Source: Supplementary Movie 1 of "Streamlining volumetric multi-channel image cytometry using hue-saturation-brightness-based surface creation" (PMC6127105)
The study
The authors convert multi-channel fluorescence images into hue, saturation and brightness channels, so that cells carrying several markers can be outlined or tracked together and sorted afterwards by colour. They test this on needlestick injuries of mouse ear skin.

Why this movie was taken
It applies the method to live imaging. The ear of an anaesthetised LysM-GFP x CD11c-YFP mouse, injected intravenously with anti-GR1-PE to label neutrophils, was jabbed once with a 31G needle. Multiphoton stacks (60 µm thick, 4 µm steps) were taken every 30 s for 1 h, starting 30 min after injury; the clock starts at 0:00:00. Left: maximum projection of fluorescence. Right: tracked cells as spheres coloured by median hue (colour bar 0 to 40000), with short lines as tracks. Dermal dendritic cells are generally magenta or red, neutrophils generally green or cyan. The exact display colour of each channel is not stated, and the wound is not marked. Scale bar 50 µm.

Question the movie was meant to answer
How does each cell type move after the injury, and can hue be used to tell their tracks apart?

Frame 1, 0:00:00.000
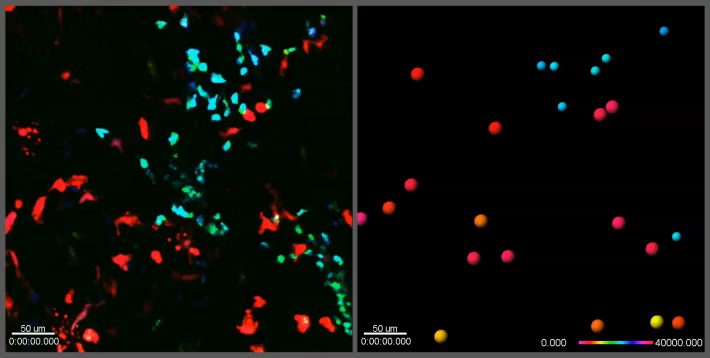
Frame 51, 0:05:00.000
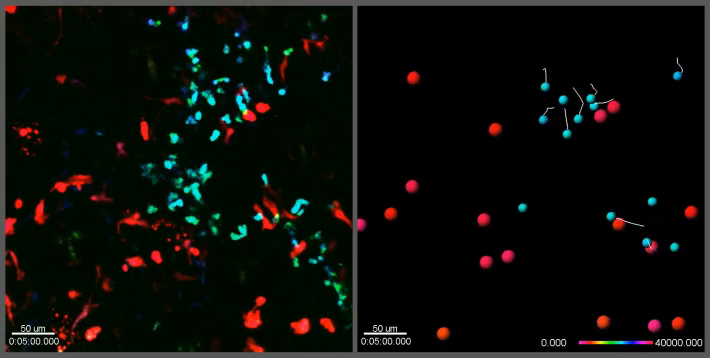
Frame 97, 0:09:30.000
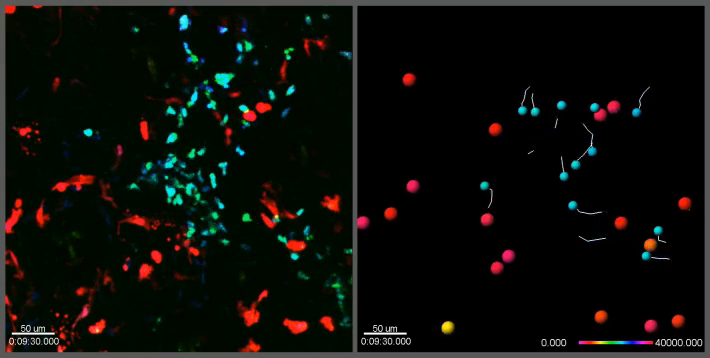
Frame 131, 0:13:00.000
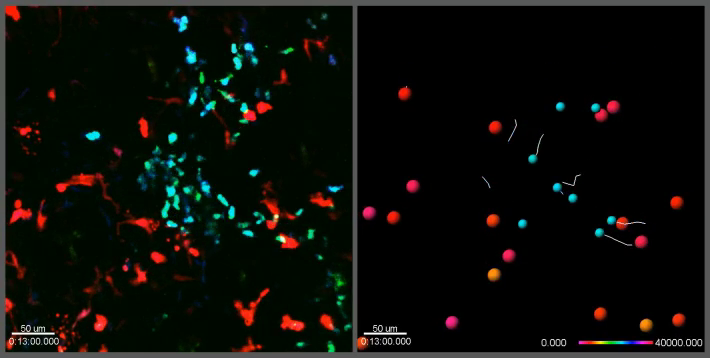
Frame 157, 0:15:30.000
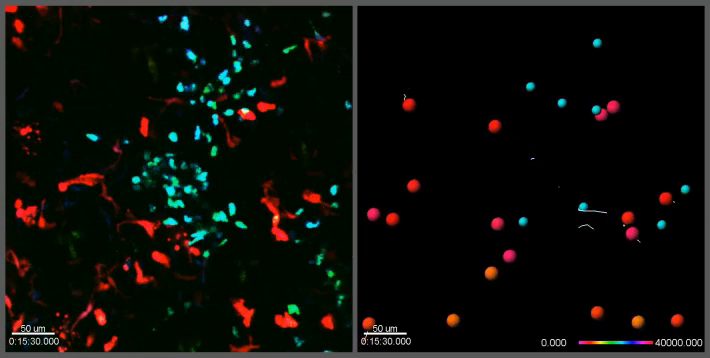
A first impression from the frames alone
A small neutrophil-signal body stays at one dendritic process tip for about 44 minutes while other neutrophils pass. Seen: a small, compact body with neutrophil-range hue lies within a few micrometres of the same spot in most sampled views from 0:00 to 0:44:30. The dendritic cell bodies beside it move and reshape. From about 0:35 a thin CD11c process appears to end on it. After the 0:45 discontinuity it is faint or mixed in signal. It differs from the earlier mixed spot between the flank pair, which had faded by 0:18:30, and my notes did not follow it. Inference: it could be an arrested or dying neutrophil held by a sentinel, a neutrophil fragment, or a cell stuck in a small vessel that the process is sampling. Identity between sampled frames is assumed. A fixed autofluorescent object is possible, although its apparent loss after 0:45 argues mildly against that.

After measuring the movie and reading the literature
Skin dendritic cell possibly eats one arrested neutrophil
Beside a needle wound in mouse skin, one small neutrophil-like body stayed put near a dendritic cell process for about 41 minutes, then split, was drawn between two dendritic cell processes and faded away, which may show a dying neutrophil being eaten.

What could not be tested comes first. The movie is a projection with no death dye and no companion movie, so contact, death and internalisation of this body are inferred, from one event.

The observation itself holds. Most neutrophils here travel, but one small GR1+ LysM+ body on the right flank stays from 0:00 to 45:00 in all 120-time-point views up to then, with median steps of 0.012 µm/s against 0.10 µm/s for tracked neutrophils. Passing cells overlap it at 5-6 and 20-22 min. A CD11c process lies close by from the start, not only from 35 min.

Arrest alone is not special. Twelve neutrophil-range bodies rest for 15 min or more, and this is merely the longest. Its ending is what stands out. At 38.5 min a neighbouring CD11c cell sends a second process down. At 41.5 min the body, by now round, splits into a greenish and a bluer piece. It then moves 7.6 µm into the corner between the two processes while CD11c signal rises over it. Peak GR1 and LysM then fall in steps, leaving a faint green remnant. That resembles a dying neutrophil being engulfed.

The control count limits this reading. Three of the 12 resting bodies are clearly in CD11c contact, and only this one fades within a CD11c cell. One separates intact. One shrinks and fades after the CD11c cells have moved away, so fading can happen without uptake. This body's area is nearly flat before 41 min, and its GR1/LysM ratio rises unevenly, as it also does in a body without CD11c contact. The last part of the fading crosses a splice worth about 2-3.5 min of change, though splitting and inward movement precede it and landmarks are unchanged. Spillover subtraction is unlikely: the signal is bright where CD11c is stronger and gone where it is weaker. I put uptake at about 55%; cause and order of death are untested.

The source paper does not report it. Its Fig. 6 includes the body unmarked, and Supplementary Fig. 2 and the other supplements show tracks, statistics and legends only. The nearest paper I opened filmed resident dermal macrophages engulfing apoptotic neutrophils 24 h after sand fly bite; dermal DCs are known to acquire injected neutrophils and to reach and retract when engulfing parasites. What remains new is one candidate in sterile injury, lost only after a second CD11c process arrives. This is a new case of a known kind; raw z-stacks, a death dye and more events would decide it.

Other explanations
1. The body breaks up by itself (dying neutrophil or debris) and the CD11c cells merely crawl over it. For: (276,216) fades with no CD11c cell over it. Against: this body moves 7.6 µm into the CD11c junction while fading. About 18%.
2. A live paused neutrophil overlapped by chance. For: (93,137) rests 36.5 min with no CD11c contact (0% of time points), then elongates and moves off; (241,108) separates from its CD11c cell intact. Against: this body splits and dims in place. About 12%.
3. Leaves the stack, or is in a vessel, or is lost during the splice. For: the splice; no vessel dye. Against: splitting, dimming and inward movement start before the splice; landmarks unchanged; a remnant stays. About 9%.
4. Spillover subtraction by bright CD11c removes green and blue (channel arithmetic was used). Against: at 45:00 the peak pixel has R 133 with G 216, B 156; at 47:00 R is 87 with G 55, B 9. About 3%.
5. Fixed autofluorescence, or a relay of passing cells: about 3% together; wrong colour, and no gap in 120 time points to 45 min except brief overlaps.

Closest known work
Nearest, opened: PMC7660907. Confocal intravital imaging of mouse skin 24 h after sand fly bite; resident dermal macrophages engulf infected and non-infected apoptotic LysM-GFP neutrophils, peripheral to the swarm, with blebbing. Same: real-time neutrophil uptake by a skin phagocyte beside a swarm. Differs: bite with parasites, 24 h, manocept-labelled macrophages.
PMC3280984 (opened): dermal DCs take up neutrophils injected into mouse ear within 4 h, including in a mix with uninfected ones. Same: CD11c+ cells acquire neutrophil material in ear skin. Differs: flow cytometry in the passages read, not imaging; Leishmania.
PMC2583051 (opened): CD11c-YFP ear; DDC pseudopods reach out, engulf Leishmania, retract. Same reach-and-retract. Differs: prey; sham injection did not alter DDC behaviour.
Not opened: PMC8648768 (cites Uderhardt 2019 on resident macrophage cloaking), PMC7612538 and PMC7262594 (fly corpse clearance).
What is left as new: one filmed candidate in sterile needle injury, 70-77 min after the jab, with a long wait and a second CD11c process arriving before loss.

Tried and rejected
- Relay of passing cells: not seen in 120 time points.
- Drift or refocus: no shift above 0.8 px; landmarks unchanged at 45:30, though the splice is real.
- Fixed autofluorescence: wrong colour.
- 'Stationary neutrophils are unique here': rejected, 12 found, and about two dozen sites of persistent signal.
- 'All arrested bodies touching CD11c cells are eaten': rejected, 1 of 3.
- 'Gradual shrinkage before the split': weakened; the body shortens and rounds, but area goes only 35 to 31 px.
- 'Steadily rising GR1/LysM marks death': weakened; uneven, and (186,188) also rises, 1.18 to 1.67, without CD11c contact, and (243,107) rises 0.98 to 1.11. Display saturation compresses ratios.
- 'The process tows the body': x positions correlate (rho 0.83) but detrended correlation is 0.09, and the tip is partly defined from the body.

